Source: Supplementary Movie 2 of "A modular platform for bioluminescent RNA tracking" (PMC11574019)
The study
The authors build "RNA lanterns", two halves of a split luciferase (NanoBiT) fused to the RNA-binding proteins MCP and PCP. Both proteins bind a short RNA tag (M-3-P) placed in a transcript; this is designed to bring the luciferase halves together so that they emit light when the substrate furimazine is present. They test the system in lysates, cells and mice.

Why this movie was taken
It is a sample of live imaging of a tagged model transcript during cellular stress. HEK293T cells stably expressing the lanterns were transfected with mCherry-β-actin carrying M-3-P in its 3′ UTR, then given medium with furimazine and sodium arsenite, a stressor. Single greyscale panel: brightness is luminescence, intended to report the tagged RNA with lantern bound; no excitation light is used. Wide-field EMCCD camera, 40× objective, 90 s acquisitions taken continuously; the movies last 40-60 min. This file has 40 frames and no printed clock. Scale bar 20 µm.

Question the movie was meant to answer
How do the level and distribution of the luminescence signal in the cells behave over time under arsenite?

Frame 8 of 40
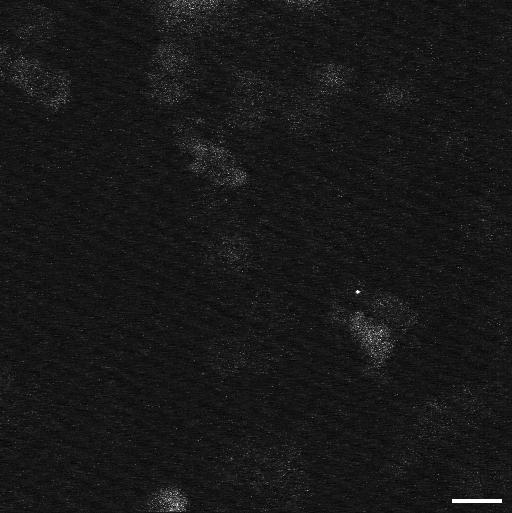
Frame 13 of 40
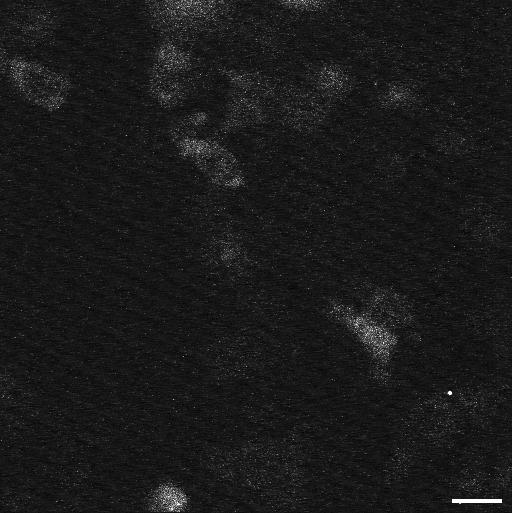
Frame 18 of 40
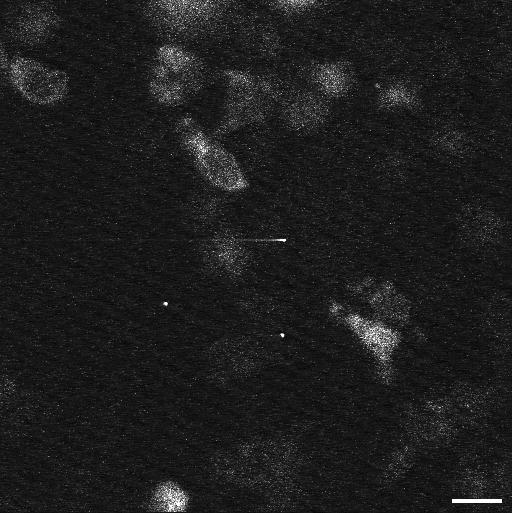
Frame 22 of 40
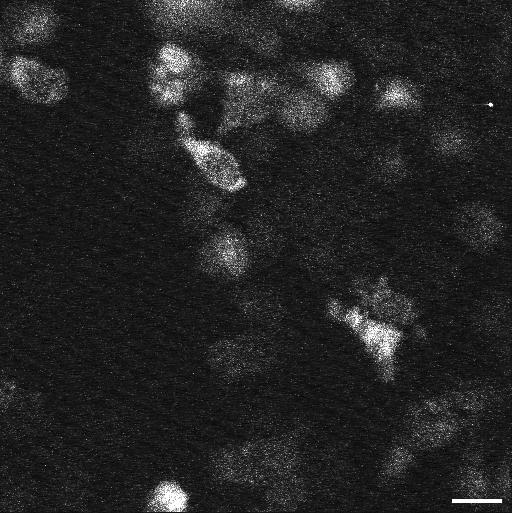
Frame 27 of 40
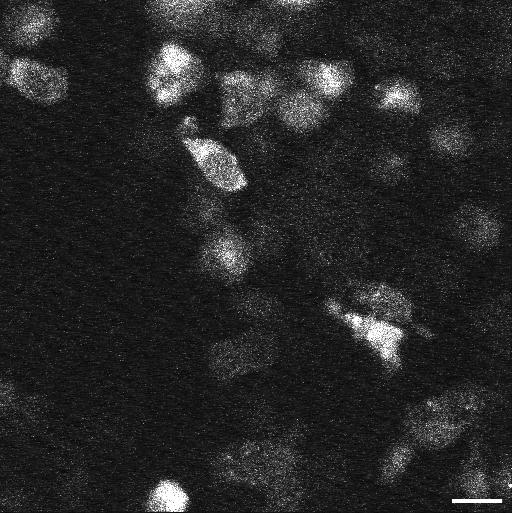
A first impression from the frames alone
Light rises in two phases, with a shared pause before a second, steeper rise. Cells brighten to about frame 11, change little or dim slightly through about frames 12-15, then rise steeply together from about frame 16. Simple substrate entry should slow smoothly towards a plateau, so a pause followed by acceleration suggests that a second process starts. Candidates, all inference: arsenite makes membranes leakier to furimazine or blocks its efflux; stress or ribosome run-off frees the 3' UTR tag for lantern binding; cellular redox or furimazine breakdown changes; or the medium, temperature or focus changed. Cells of different brightness share the timing, which favours a field-wide cause over separate RNA changes in each cell. The grey level on the sheets is not calibrated, so the depth of the pause is uncertain.

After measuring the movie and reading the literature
Glow slows, then surges together in all cells
In one movie of arsenite-treated cells carrying a light-emitting RNA sensor, the glow rises, slows, then climbs about fivefold in all 27 measured cells at about the same time; the movies cannot say whether the RNA, the fuel for the light, the cells or the dish caused the surge.

The cause of this surge cannot be tested here: no movie lacks arsenite, none uses intact NanoLuc, and no temperature log or RNA measurement is supplied. What follows separates the seen from the guessed.

The RNA lantern glows only where the two luciferase halves meet and furimazine is present, so brightness mixes RNA, lantern and substrate. In Movie 2 mean cell light climbs to 11 grey levels by frame 11, creeps to 14 by frame 15, surges to 55 by frame 26, then slowly falls. Counting split cells once, all 27 cells or clusters climb more steeply the second time, with break frames between 14.8 and 17.6. Growth slows first in 26 of 27, but by more than half in only 11, and none dims. So the first reader was right about two phases and too strong about the pause.

This is not a display effect. Noise at a given grey level is unchanged through frames 10-39, full-field light rises too, and sharpness does not drop at the pause, using an index that does detect artificial blur. The 7 bright, little-saturated cells alone give the same result, so glow from neighbours does not create it. One saturating curve fits poorly; two sigmoids fit well.

Of four other movies, only Movie 4 repeats it, with a different tagged transcript: 38 of 43 regions dip slightly and 43 of 43 rise again. Its first phase is much larger than in Movie 2. Movies 1, 3 and 5 lack the pattern, though clipping hides their early light.

Shared timing and recurrence with a second transcript favour a common cause: substrate supply, temperature or handling, or arsenite changing furimazine access. But furimazine and arsenite were added together, so every cell's own stress clock started at once, and an RNA or lantern-assembly response is not excluded. Blocked ABCG2 efflux is weakened, because inhibitors did not raise furimazine light in ordinary HEK293 cells. Warming is possible: static imaging used a heating pad, though none is described for these movies. The clock is uncertain too, since some frame counts do not fit 90 s and 60 min.

The paper shows brighter cells at the end than at the start, and G3BP1 staining without luminescence, but no time trace under arsenite. Its doxycycline trace is smooth but sparse. Searches found no report of this course.

The lesson, an inference, is that start-versus-end luminescence in these movies should not be read as RNA change without no-arsenite and intact-NanoLuc controls. The time course in Movie 2 is solid; its generality is 2 of 5 movies; its mechanism is open.

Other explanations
1. Display scaling, camera gain or focus: under 5%. Fixed noise calibration, full-field rise, sharpness test with a positive control.

2. Single saturating substrate entry at constant conditions: under 3%; rejected by shape.

3. Warming, convection or handling: about 25%. For: shared timing; dip and recovery in Movie 4; static-imaging Methods use a heating pad 'to encourage enzyme turnover'. Against: no pad is described for the stress movies; size of the rise; similar timing in two dishes.

4. Arsenite-driven furimazine access (leak, or loss of a sink): about 25%. For: delayed, in all cells, two transcripts. Against: no permeability marker; absent from 3 of 4 other arsenite movies. The ABCG2-efflux version is weak: furimazine is an ABCG2 substrate, but inhibitors gave about 0% increase in empty-vector HEK293 cells.

5. More lantern assembled (new transcription, tag freed, hook effect relieved): about 20%. For: the paper says signal depends on RNA and lantern amounts, including a hook effect. Against: similar in two transcripts. Not excluded.

6. Uneven frame times or cut frames: about 10%. A single gap would give one step, not about eleven frames of graded rise. But the clock is unsettled: Movie 3 has 67 frames for a stated 60 min, and Fig. S10 lists 71 frames of 90 s for about 1 h.

7. Light from neighbours making dim cells look synchronous: cannot explain the break, since 7 of 7 bright unsaturated cells show it.

8. Nuclear exclusion or shape change: inconclusive. Nucleus/cytoplasm ratio in one elongated cell wanders (0.65 at frames 13-14, 0.40 at 17, 0.59 at 19, 0.68 at 29), confounded by movement and saturation; its area also grows from about 1,230 to 1,740 px by frame 19.

Remainder, roughly 10%: unassigned.

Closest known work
PMC11574019 (opened): same experiment and nearest paper; reports start-versus-end brightening only. What is left as new is the two-phase time course.

PMC10659404 (opened): NanoLuc in HEK293; furimazine is effluxed by overexpressed human ABCG2 and inhibitor raises light there, but not in empty-vector cells. Same substrate and cell family; no arsenite, 5-minute readings.

PMC6721044 (opened, passages read): furimazine-fed NanoLuc sensor in HEK293A under metabolic inhibition; luminescence decays over about 30 min, no second rise in the passages read. Intact luciferase, different stress.

PMC7826950 (not opened, abstract opening only): NanoLuc as an intracellular ionic strength sensor; a lead only.

Nine searches on arsenite with luciferase or NanoBiT light, permeability, efflux, temperature and RNA lanterns returned titles and openings with no report of a two-phase rise. The search covers only open-access titles and abstracts.

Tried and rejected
Display rescaling, by noise against mean: rejected. Frame 40 differs and was set aside. Duplicate or blended frames: none. Focus and drift: no matching change, index checked by artificial blur. Single-curve uptake: rejected. Spatial wave: weak position correlations, no clean front. Over-counting of split cells: merged from 41 regions to 27 units, result holds. Light from neighbours: bright-only subset holds. Nuclear redistribution as trigger: inconclusive. Endogenous ABCG2 block: weak on published data. Counting Movies 1, 3 and 5 as repeats: rejected.

